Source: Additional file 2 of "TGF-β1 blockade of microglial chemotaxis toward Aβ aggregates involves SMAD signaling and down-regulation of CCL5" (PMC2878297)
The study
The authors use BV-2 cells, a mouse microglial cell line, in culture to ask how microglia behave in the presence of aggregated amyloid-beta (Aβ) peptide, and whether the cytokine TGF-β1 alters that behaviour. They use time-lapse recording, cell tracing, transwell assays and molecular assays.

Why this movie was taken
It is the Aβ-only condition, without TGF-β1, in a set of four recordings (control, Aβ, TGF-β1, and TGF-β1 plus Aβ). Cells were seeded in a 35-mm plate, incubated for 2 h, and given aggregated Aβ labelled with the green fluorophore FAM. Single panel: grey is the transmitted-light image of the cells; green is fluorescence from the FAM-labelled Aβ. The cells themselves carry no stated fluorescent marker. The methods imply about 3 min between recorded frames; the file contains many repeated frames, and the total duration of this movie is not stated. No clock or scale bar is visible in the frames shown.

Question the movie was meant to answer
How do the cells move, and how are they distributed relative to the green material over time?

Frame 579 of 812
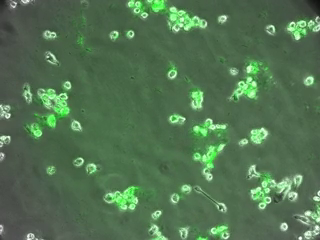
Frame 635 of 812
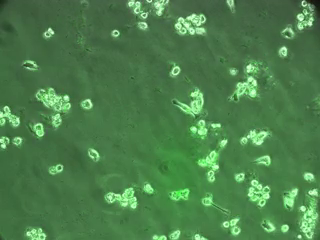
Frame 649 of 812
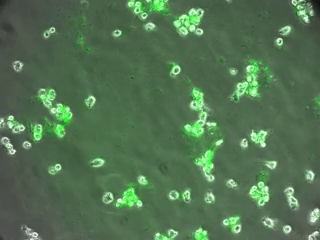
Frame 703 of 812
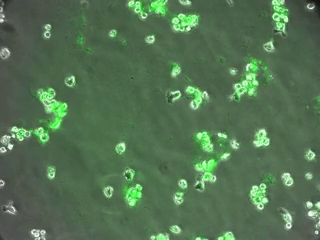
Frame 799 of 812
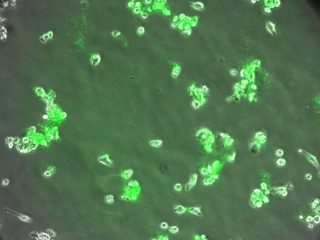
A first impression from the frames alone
Cells leave a hazy Aβ patch behind after carrying peptide into this area, suggesting redeposition. No distinct patch of this form is visible at this place in the close-ups up to about frame 440. At 556-625 peptide accompanies the tangled cells above the rosette. Once they separate, a rounded, diffuse patch remains on bare substrate from 649 to 811, hardly moving. Earlier, a far-right deposit had been hauled toward these cells. The movie may therefore show microglia transporting Aβ and putting it down, so they create a new extracellular deposit as well as gather old ones. Linking the patch to that earlier deposit is inference; settling from the medium or exposure of hidden peptide are alternatives.

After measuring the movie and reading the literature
Microglia drag an amyloid clump, then leave it
In one event in a dish, mouse microglia-like cells pulled a loose clump of amyloid peptide from where it lay to other cells, and a similar amount of label was later left as a bare patch beside a cell cluster, although whether some of it passed through the inside of cells could not be tested.

Limits first: this is one event in one movie. No test here separates label inside cells from label outside, and the track is broken at frames 337-529, where continuity is judged by eye.

The patch itself is real. Just above the lower-right rosette the substrate was bare and unlabelled at frames 265-373 and 481-529. Green haze is there from about 553, and from 649 to 811 no cell outline covers it.

Its history goes back further than the first reader managed. A speckled deposit lay still near the right edge until one cell came in at about 217-229, gathered it and hauled it down and left, haze trailing behind the cell body. By 325 it had reached other cells. There a green web stayed in view, stretched between an elongated and a round cell. At about 541-571 haze moved left to the final spot alongside an elongated cell; tracking backward from the bare patch ends at (273,187) at frame 529, near where the haul ended.

That argues against settling and unmasking. It also narrows 'redeposition'. Haze was outside cells during the haul and was at the final spot before a round cell sat on it at 595-619, so pulling and letting go is the simpler account. The measurements do not all agree. Label outside cells fell to about a fifth to a quarter of the transit value at 535-607, which overlying cells or temporary uptake could both produce. Transit label (5164±1030) exceeded the source (3422±200), and the patch held 4309±469: similar, but not proof of one conserved mass.

The patch is not firmly fixed. It swings about 10 px and back on a stable background while abutting the rosette's top cell. Co-movement is moderate in y and weak in x, and negative in x against the rosette body, so tethering is possible but not shown.

In the only other labelled movie (with TGF-β1) one cell pulls through label and leaves a wake, by eye; the unlabelled controls cannot test this. Of 19 new bare-label areas in the main movie, only this one was traced.

The source passages I read do not mention moved aggregates, although Figure 3A appears to show the deposit in transit and the later patch, outside its box. Microglial relocation of Aβ is already known in vivo, attributed to uptake and carriage. What remains new is modest: a single case that looks like dragging and abandonment of an extracellular tangle. A membrane dye, a quencher and photoconverted peptide would decide it.

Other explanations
Part or all internalised and then expelled (about 20%). For: a green-filled round cell sits on the spot at 595-619 and leaves haze; label outside cells drops at 535-607. Against: haze is already visible at the spot at 555-591, before that cell sat there, and trails outside cell outlines during the haul.
Peptide added by the rosette or passing cells (about 25% as a contributor). For: source-to-transit label rises about 50% and neighbours are green. Against: haze enters from the haul's end point.
Settling from medium (under 3%). Against: spot empty at 481-529 and the patch arrives by moving in.
Unmasking of a stationary deposit (under 3%). Against: bare unlabelled substrate at 265-373 and 481-529.
Out-of-focus cell, compression or drift (under 5%). Against: persists more than 160 frames with no cell outline; background is stable.
Still tethered to the rosette, not freestanding (about 50%, compatible with relocation). For: it abuts the topmost cell (8.9±1.7 px) and correlates in y, 0.68-0.75. Against: x correlation is only 0.38-0.45, below the 95th centile of a shifted null computed with the less reliable tracker of a check (0.56); it is negative against the rosette body (-0.47; -0.51). Tethering is therefore untested, not shown.

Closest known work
Nearest: PMC8737330 (opened by passages): two-photon imaging of Aβ-containing microglia carrying Aβ to a laser lesion where Aβ builds up, and microglia-dependent Aβ in grafts. Same: microglia displace Aβ to a new place. Differs: in vivo, and attributed to uptake and carriage. What is left as new is only the manner: one visibly trailing tangle, dragged, worked by several cells and left.
PMC9225945 (opened by passages): review arguing microglia build dense-core plaques by phagocytosis, death and exocytosis; same idea of cell-made deposits, different mechanism.
PMC2878297: source paper, opened; clustering only.
PMC11621353 (abstract only): microglia in plaque initiation and compaction. PMC12997214 (opening only): digestive exophagy of aggregates too large to swallow; not transport.

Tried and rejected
Two top-cell trackers locked onto wrong cells (early frames of): a check gave x correlation -0.04, y 0.20, and a check gave x 0.59, y 0.64 against a null 95th centile of 0.56 in x. Ring-template tracking replaced them, without a null of its own. The rosette centroid gave -0.47 in x and 0.78 in y.
A static-deposit control was spoiled by a passing cell, so background registration was used; windows crossed by cells gave large false shifts.
A whole-field map found 19 new and 19 lost bare-label areas over 12 px. This patch is 1 of the 19 new and the source deposit 1 of the 19 lost; the other 18 of each were not traced, so the frequency of hauling is unknown and some may have other causes.
A persistence comparison found 46% of early bare label still in place late in the main movie and 14% in S4, at different thresholds. It gives no support for hauling being specific to the Aβ-only condition and was not interpreted further.

